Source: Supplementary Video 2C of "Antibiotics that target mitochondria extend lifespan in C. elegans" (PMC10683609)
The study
The authors treat adult Caenorhabditis elegans with compounds that act on mitochondria or metabolism and test what these do to lifespan and to markers of ageing, including body movement and contraction of the pharynx (pumping).

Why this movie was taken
It is one of four (2A-2D) recorded after about 14 days of treatment (the methods say 13 days from young adult), apparently one per group: control; doxycycline plus azithromycin (1 μM each); vitamin C alone (250 μM); all three together. The caption does not say which group is 2C: listed order suggests vitamin C alone, but this is unsure. The worms are wild-type N2, filmed on a solid plate with an EVOS imaging system. In the lifespan protocol, plates hold 25 μM FUdR, which stops eggs hatching, and heat-killed OP50 bacteria as food. Single panel, one worm; it looks like transmitted light, with no fluorescent marker described. Scale bar 200 μm. Frame interval not given.

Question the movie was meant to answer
How does a worm of this age and treatment move its body, and what does its pharynx do?

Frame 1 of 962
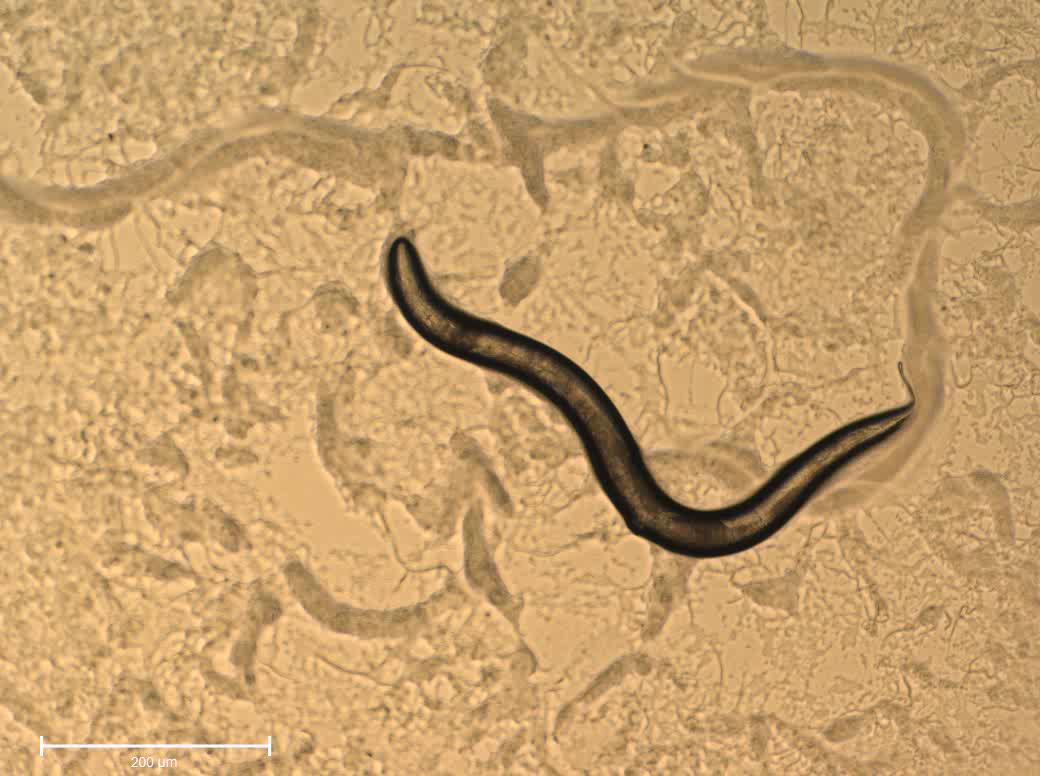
This is an adult C. elegans hermaphrodite whose two muscle systems are the readout. Body-wall muscle runs lengthwise in dorsal and ventral bands. Cholinergic motor neurons excite one side while GABAergic neurons relax the other, and alternating bends travelling along the body push the worm over the agar. The pharynx, a separate muscular tube in the head, pumps and grinds bacteria under its own myogenic rhythm, sped up by neurons such as MC. Both systems need ATP and calcium cycling, and both are known to decline with age, so a worm about two weeks into treatment tests how well muscle and its neural drive have lasted; the compound given here is uncertain.

The worm now holds about one and a half body waves, from the blunt head to the whip-like tail. The small mid-body bump is probably the vulva, marking the ventral side; it sits on the outside of the deepest bend, so dorsal muscle should be the shortened side there. The smooth, turgid outline suggests an intact cuticle and hydrostatic skeleton. The tail lies against a winding furrow in the food, probably this worm's own track, implying earlier crawling. One frame cannot show whether it is moving now. The outlines of the pharyngeal bulbs are faint, but a small dark spot roughly 80 µm behind the nose, just ahead of the dark intestine, is where the grinder of the terminal bulb should lie.

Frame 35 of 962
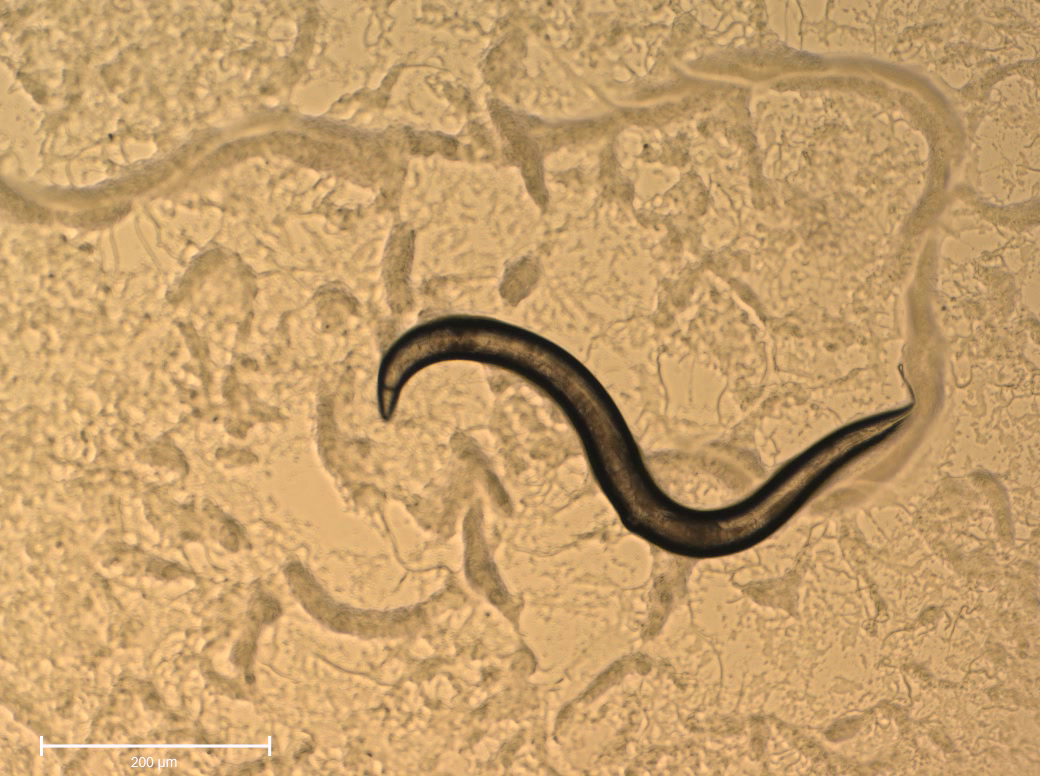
The worm is swinging its head and neck from a dorsal to a ventral bend, while the rest of the body holds its posture. The head first curves away from the probable vulva side, straightens, then hooks toward that side, so ventral muscle in the head and neck is probably shortening as dorsal muscle relaxes. The swing runs fastest midway, after a slower start. In other work, SMD and RMD motor neurons drive such bends, so at least this circuit and its muscle still work.

The worm gains almost no ground: the tail stays in place and the deep bend behind the vulva barely shifts. This could be exploratory head movement or the start of a turn, or weak posterior movement with age; this interval cannot separate them. The head leaves an imprint in the food, supporting the idea that worms made the tracks. The head tip now tapers, so its earlier bluntness was probably partly tilt. A crosswise line near it is not evidence of pumping.

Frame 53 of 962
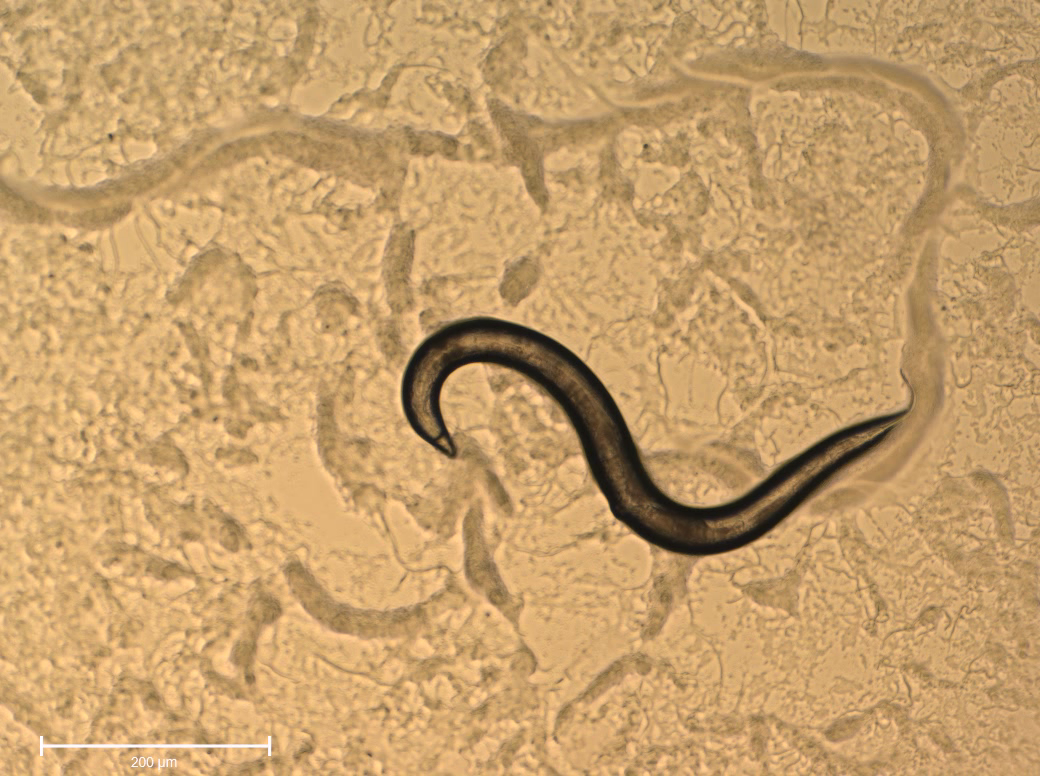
The worm is tightening the ventral bend of its head and neck and has begun to creep forward, so body-wall muscle behind the head is now producing some thrust. The head tip keeps curling toward the vulva side, slowing partway through and then speeding up, while the neck is drawn inward into a hook. This fits sustained shortening of ventral muscle with dorsal muscle relaxed.

The probable vulva moves headward by roughly 11 µm at a fairly even pace, and the tail tip follows slightly. Because the bend near the vulva stays almost fixed on the agar, the body is sliding through it: relative to the body, the bend is passing tailward, as in forward crawling. In other work, B-type motor neurons pass such bends backward using stretch feedback. This weakens the idea that the posterior body is inactive, though progress is small and the deep head bend could still begin a turn.

The pharynx is pumping: the dark spot just ahead of the intestine, probably the grinder of the terminal bulb, jerks backward by 2–3 µm and returns several times, while the tissue behind it stays still. In other work, contraction of the pharyngeal muscle rotates the grinder (PMC7239488), so each jerk probably marks one contraction of the bulb.

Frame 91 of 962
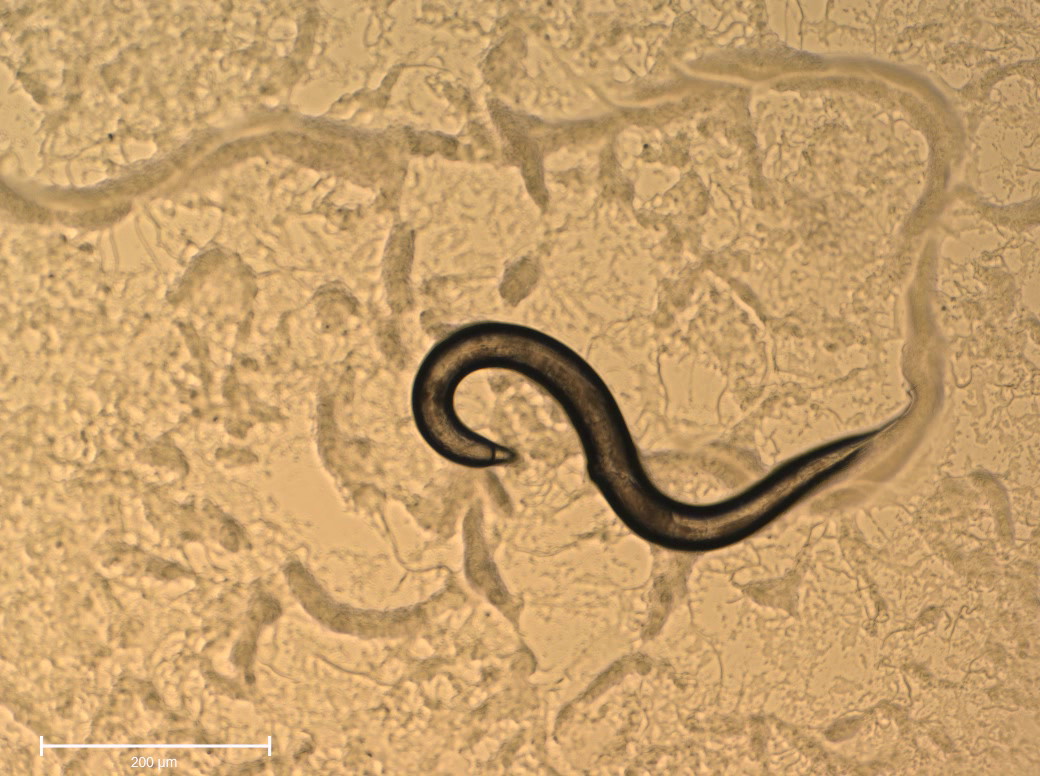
The worm first pauses, then slides forward into its ventral hook, so body-wall muscle along the trunk is now giving clear thrust. Early on, the head lengthens its reach while the probable vulva barely moves. In the second half the vulva advances headward by about 30 µm, the tail draws out of its furrow, and the head sweeps in toward mid-body. The bend behind the vulva stays nearly fixed on the agar, so the vulval region leaves it and straightens: dorsal muscle there is probably relaxing as contraction passes to segments further back.

This strengthens the case for coordinated forward crawling in bursts, and the tail's matching advance argues against a passive or stalled posterior. The tightening ventral bend favours a sharp, omega-like turn, though the head has not reached the body.

The crosswise line at the head tip disappears and returns without a pumping rhythm, probably as the head tilts. The grinder itself keeps jerking backward and returning through both the pause and the slide, so pumping does not wait for body movement.

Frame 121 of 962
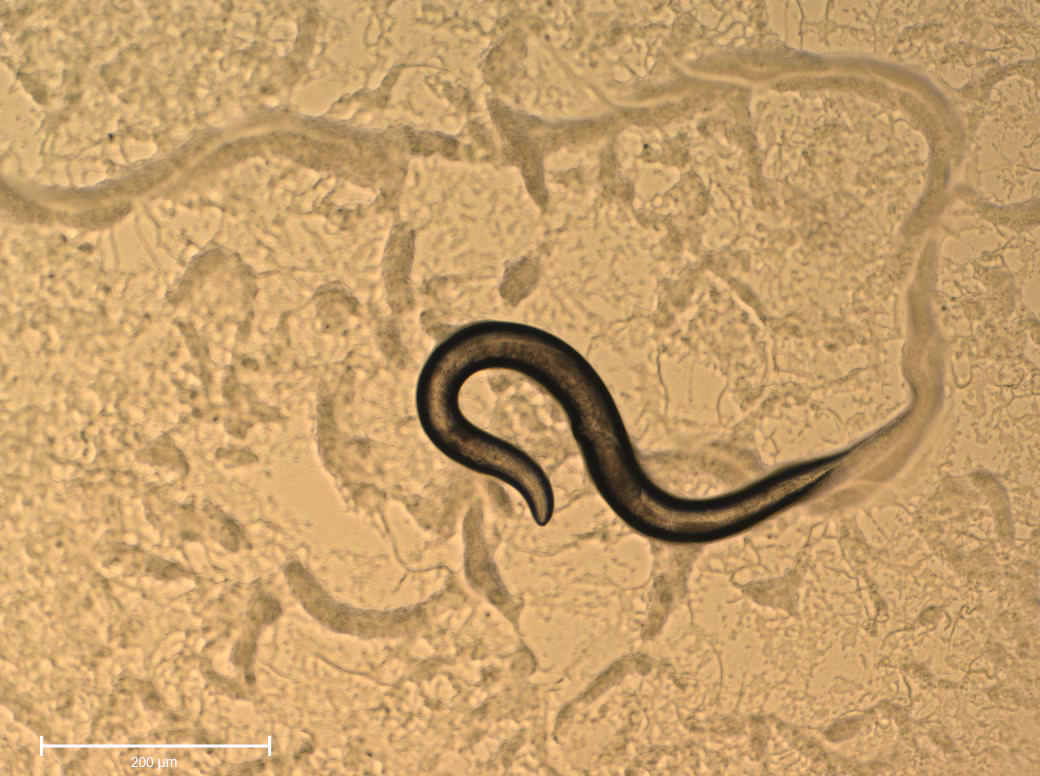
The worm has switched its head from ventral to dorsal bending and keeps crawling forward, starting a new body wave instead of closing the turn. The head first extends past the end of the hook, then curls away from the vulva side, fastest in the middle and second half and easing at the end. Dorsal head muscle is therefore probably shortening while ventral muscle there relaxes, the reverse of the earlier phase. The ventral bend remains behind it in the neck and anterior trunk.

The omega-like turn I favoured now looks less likely: this is better read as a deep forward-crawling wave, although the heading is still being reversed. The vulva advances headward by roughly 33 µm, slowing toward the end, and the tail follows, while both large bends stay nearly fixed on the agar, so trunk muscle is still passing contraction tailward. In other work, head bends seed this wave and posterior neurons relay it by stretch feedback. The line at the head tip vanishes as the head swings, consistent with tilt. The grinder stays visible, but its jerks cannot be followed reliably during this fast swing.

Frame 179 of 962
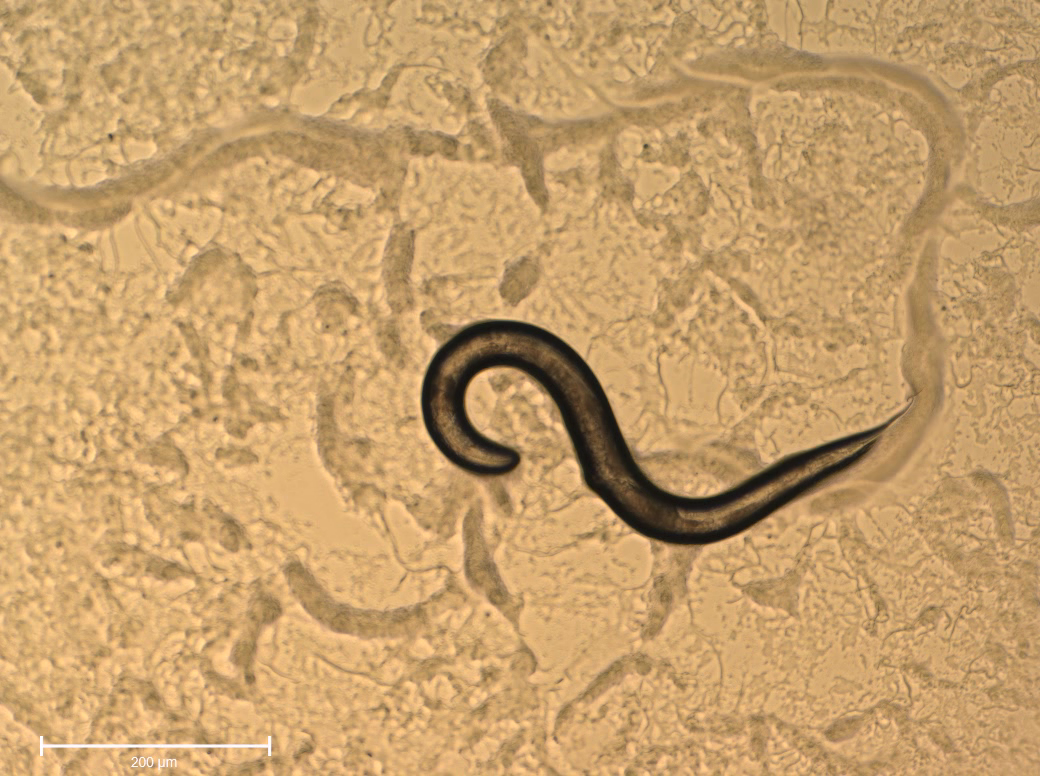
The worm has changed gear from forward to backward crawling. At first the trunk nearly stalls while the head straightens and curls dorsally again. The probable vulva then retreats tailward by roughly 45 µm, fastest midway through the retreat and slowing at the end, and the tail slides back into its furrow. Both large bends stay nearly fixed on the agar, so relative to the body they now pass headward, the opposite of before. Dorsal muscle is probably shortening again at the vulva as that region backs into the dorsal bend.

In other work, AVA interneurons and A-type motor neurons drive reversals, so this circuit probably still works here. The head's final ventral hook may come largely from withdrawing into the existing ventral bend, with some active ventral bending. The trigger is unclear: the head had neared the trunk, without visible contact, or the reversal may be spontaneous. The new forward wave I described was therefore not completed. The grinder keeps jerking backward and returning through the stall and the retreat, so the pharynx goes on pumping while the body changes direction.

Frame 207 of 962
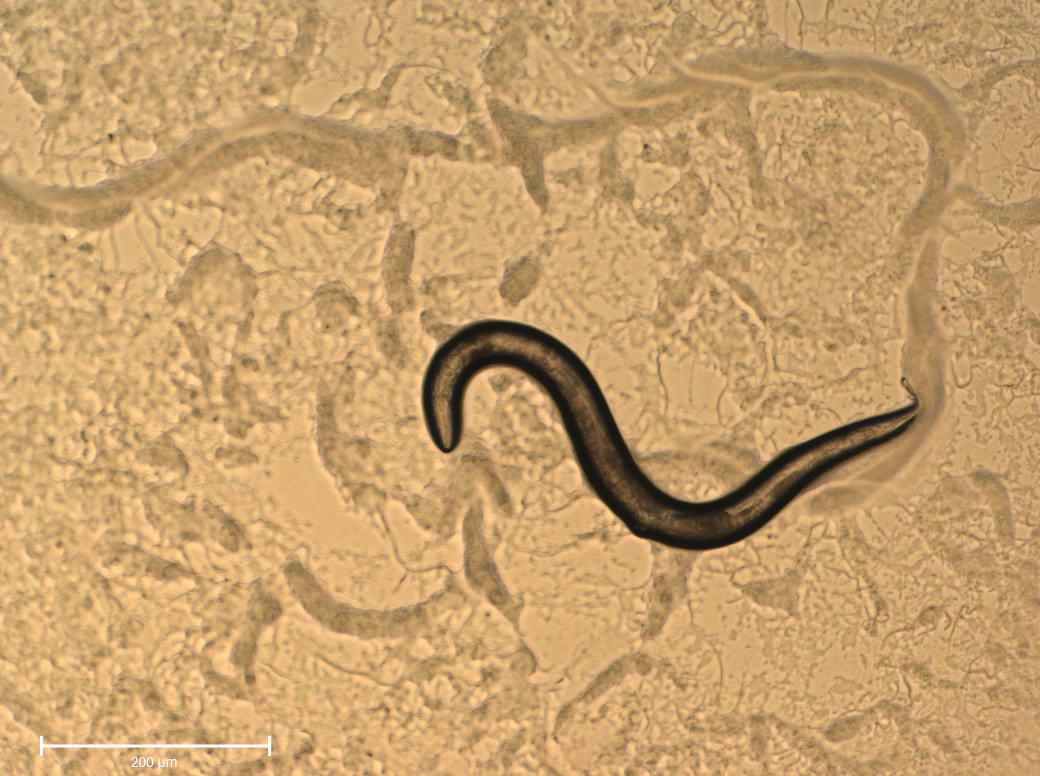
The worm keeps reversing, and the whole body now backs up as one unit. The probable vulva retreats tailward by roughly 45 µm at a fairly steady pace, while the head withdraws somewhat further along the ventral hook. Because the head mostly retraces the path of the neck, this supports withdrawal over active ventral bending as the source of that hook. Both large bends stay nearly fixed on the agar, so dorsal shortening has probably spread to the vulval region, which now lies near the apex of the dorsal bend.

The rear trunk, nearly straight before, gains a shallow ventral bend, which may be a new wave starting at the tail. In other work, A-type motor neurons can generate such rhythm during reversals. The thin tail tip hooks dorsally where it meets the old furrow, probably deflected passively by its wall, though active bending is possible. Sustained backing makes a brief twitch unlikely. The grinder's backward jerks continue throughout, so pumping is not suppressed by this reversal.

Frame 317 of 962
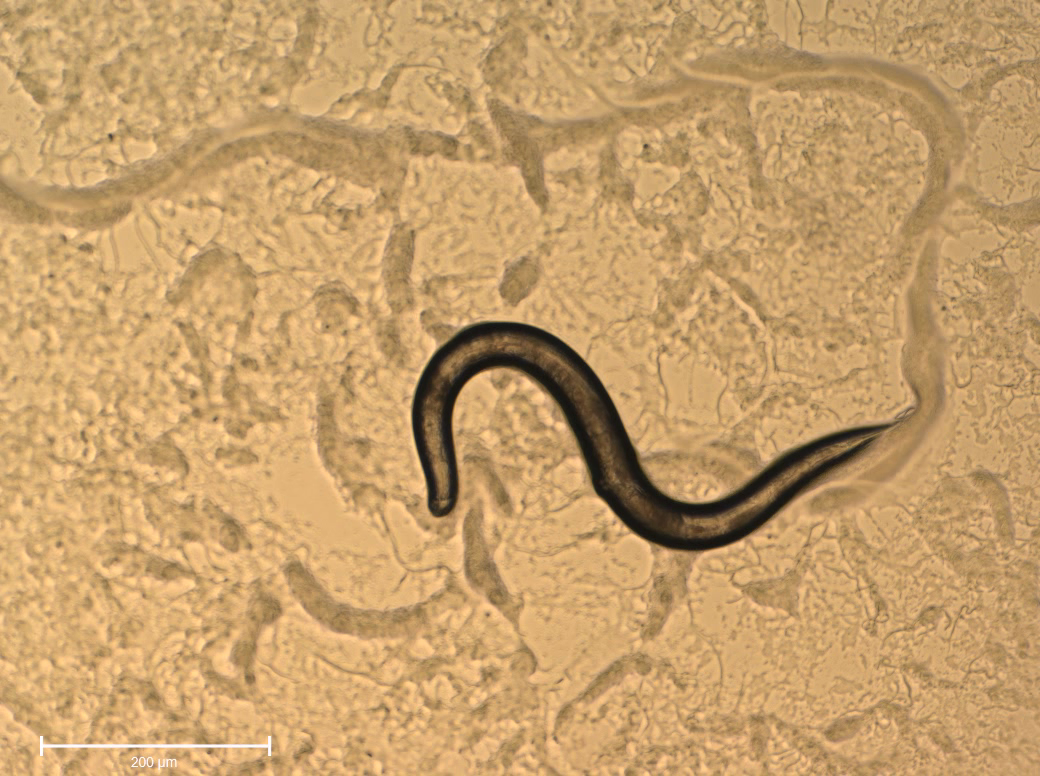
The worm ends its reversal, pauses, then crawls forward again. During the pause the head does most of the work: it swings out dorsally, reaches away from the trunk, then returns to a ventral hook. Dorsal and then ventral muscle in the head and neck are probably shortening in turn. The trunk is not wholly still: as the head reaches out, the probable vulva creeps headward by about 9 µm, then slips back by about 10 µm as the head withdraws, a second, very small backing. Only in about the last third does it advance steadily, by roughly 45 µm, while the large bends stay nearly fixed on the agar, so trunk muscle again passes bends tailward.

In other work, such a switch follows falling AVA/A-type drive and recovery of AVB/B-type drive, while head circuits can bend the head independently. The small to-and-fro of the trunk fits a wavering choice between forward and backward drive better than slow recruitment of aged muscle, though that remains possible. The rear bend I suggested might seed a new wave did not develop into one. The hooked tail tip straightens as it is drawn out along the furrow, supporting passive deflection. The grinder goes on jerking through the pause and the restart, so pumping continues.

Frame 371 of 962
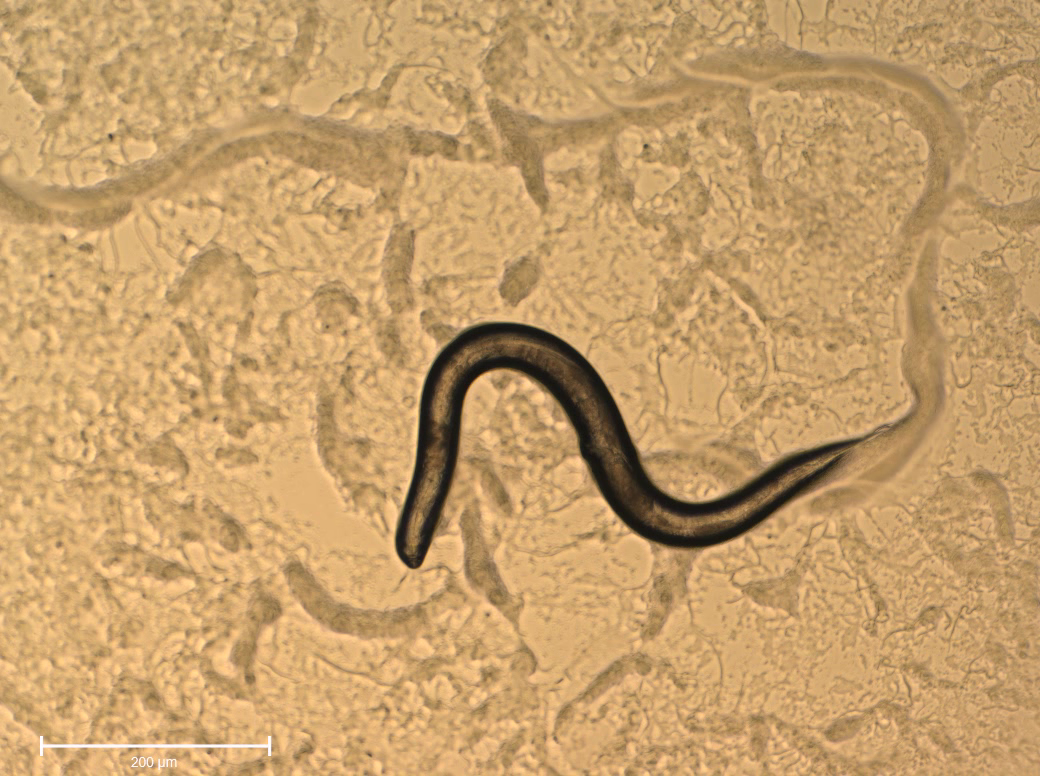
The worm carries on crawling forward, then slows almost to a stop while its head makes another dorsal swing. The probable vulva advances headward by about 30 µm, mostly in the first half, and the tail follows by a similar distance. Trunk muscle is therefore still passing bends tailward, and the vulval region has again moved out of the nearly fixed dorsal bend.

As that advance fades, the head flicks sharply away from the vulva side, holds briefly, then straightens while the neck swings dorsally, opening the ventral hook. Dorsal muscle probably shortens first at the head and then, more weakly, in the neck. This could be the start of a new forward wave, but with so little trunk advance it could equally be exploratory bending. Repeated thrust followed by head-only movement suggests intermittent forward drive, though age-related weakness remains possible.

The paler neck contains the pharynx, with darker intestine behind it. The grinder spot keeps a quick rhythm, jerking backward by 2–3 µm roughly every five or six frames, both while the trunk advances and after it slows.

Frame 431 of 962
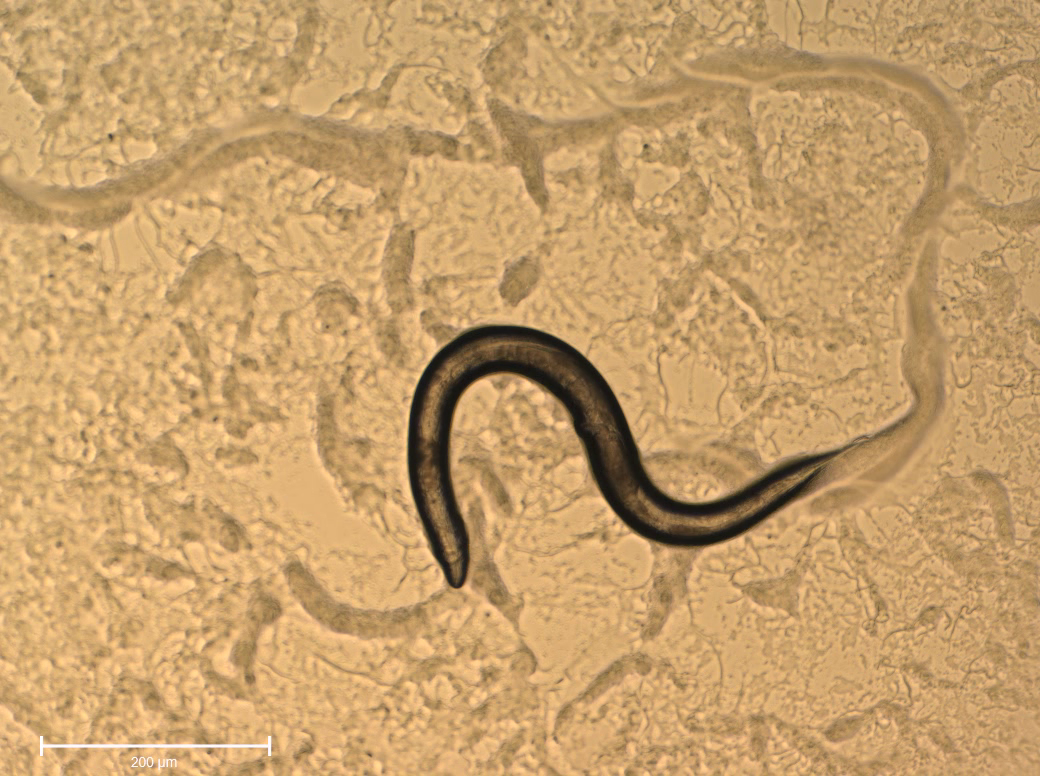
The worm swings its head back from dorsal to ventral and makes another short forward advance. The head tip swings inward quickly at first, nearly holds, then curls clearly toward the vulva side. The neck follows by bowing outward into a rounder ventral arc, so ventral muscle is probably shortening at the tip and then along the neck, as dorsal muscle relaxes. At the end the head tip uncurls and reaches forward while the neck stays ventrally bent, suggesting that ventral tension eases first at the front.

The probable vulva advances headward by only about 20 µm, mostly mid-interval as the head curls. The tail follows and both trunk bends stay nearly fixed on the agar, so trunk muscle is still relaying the forward wave. The earlier dorsal swing did not travel tailward, which favours exploratory bending over a new wave. This again fits intermittent forward drive, but cannot exclude age-related weakness. The grinder keeps jerking at a similar pace, so the pharynx is still pumping.

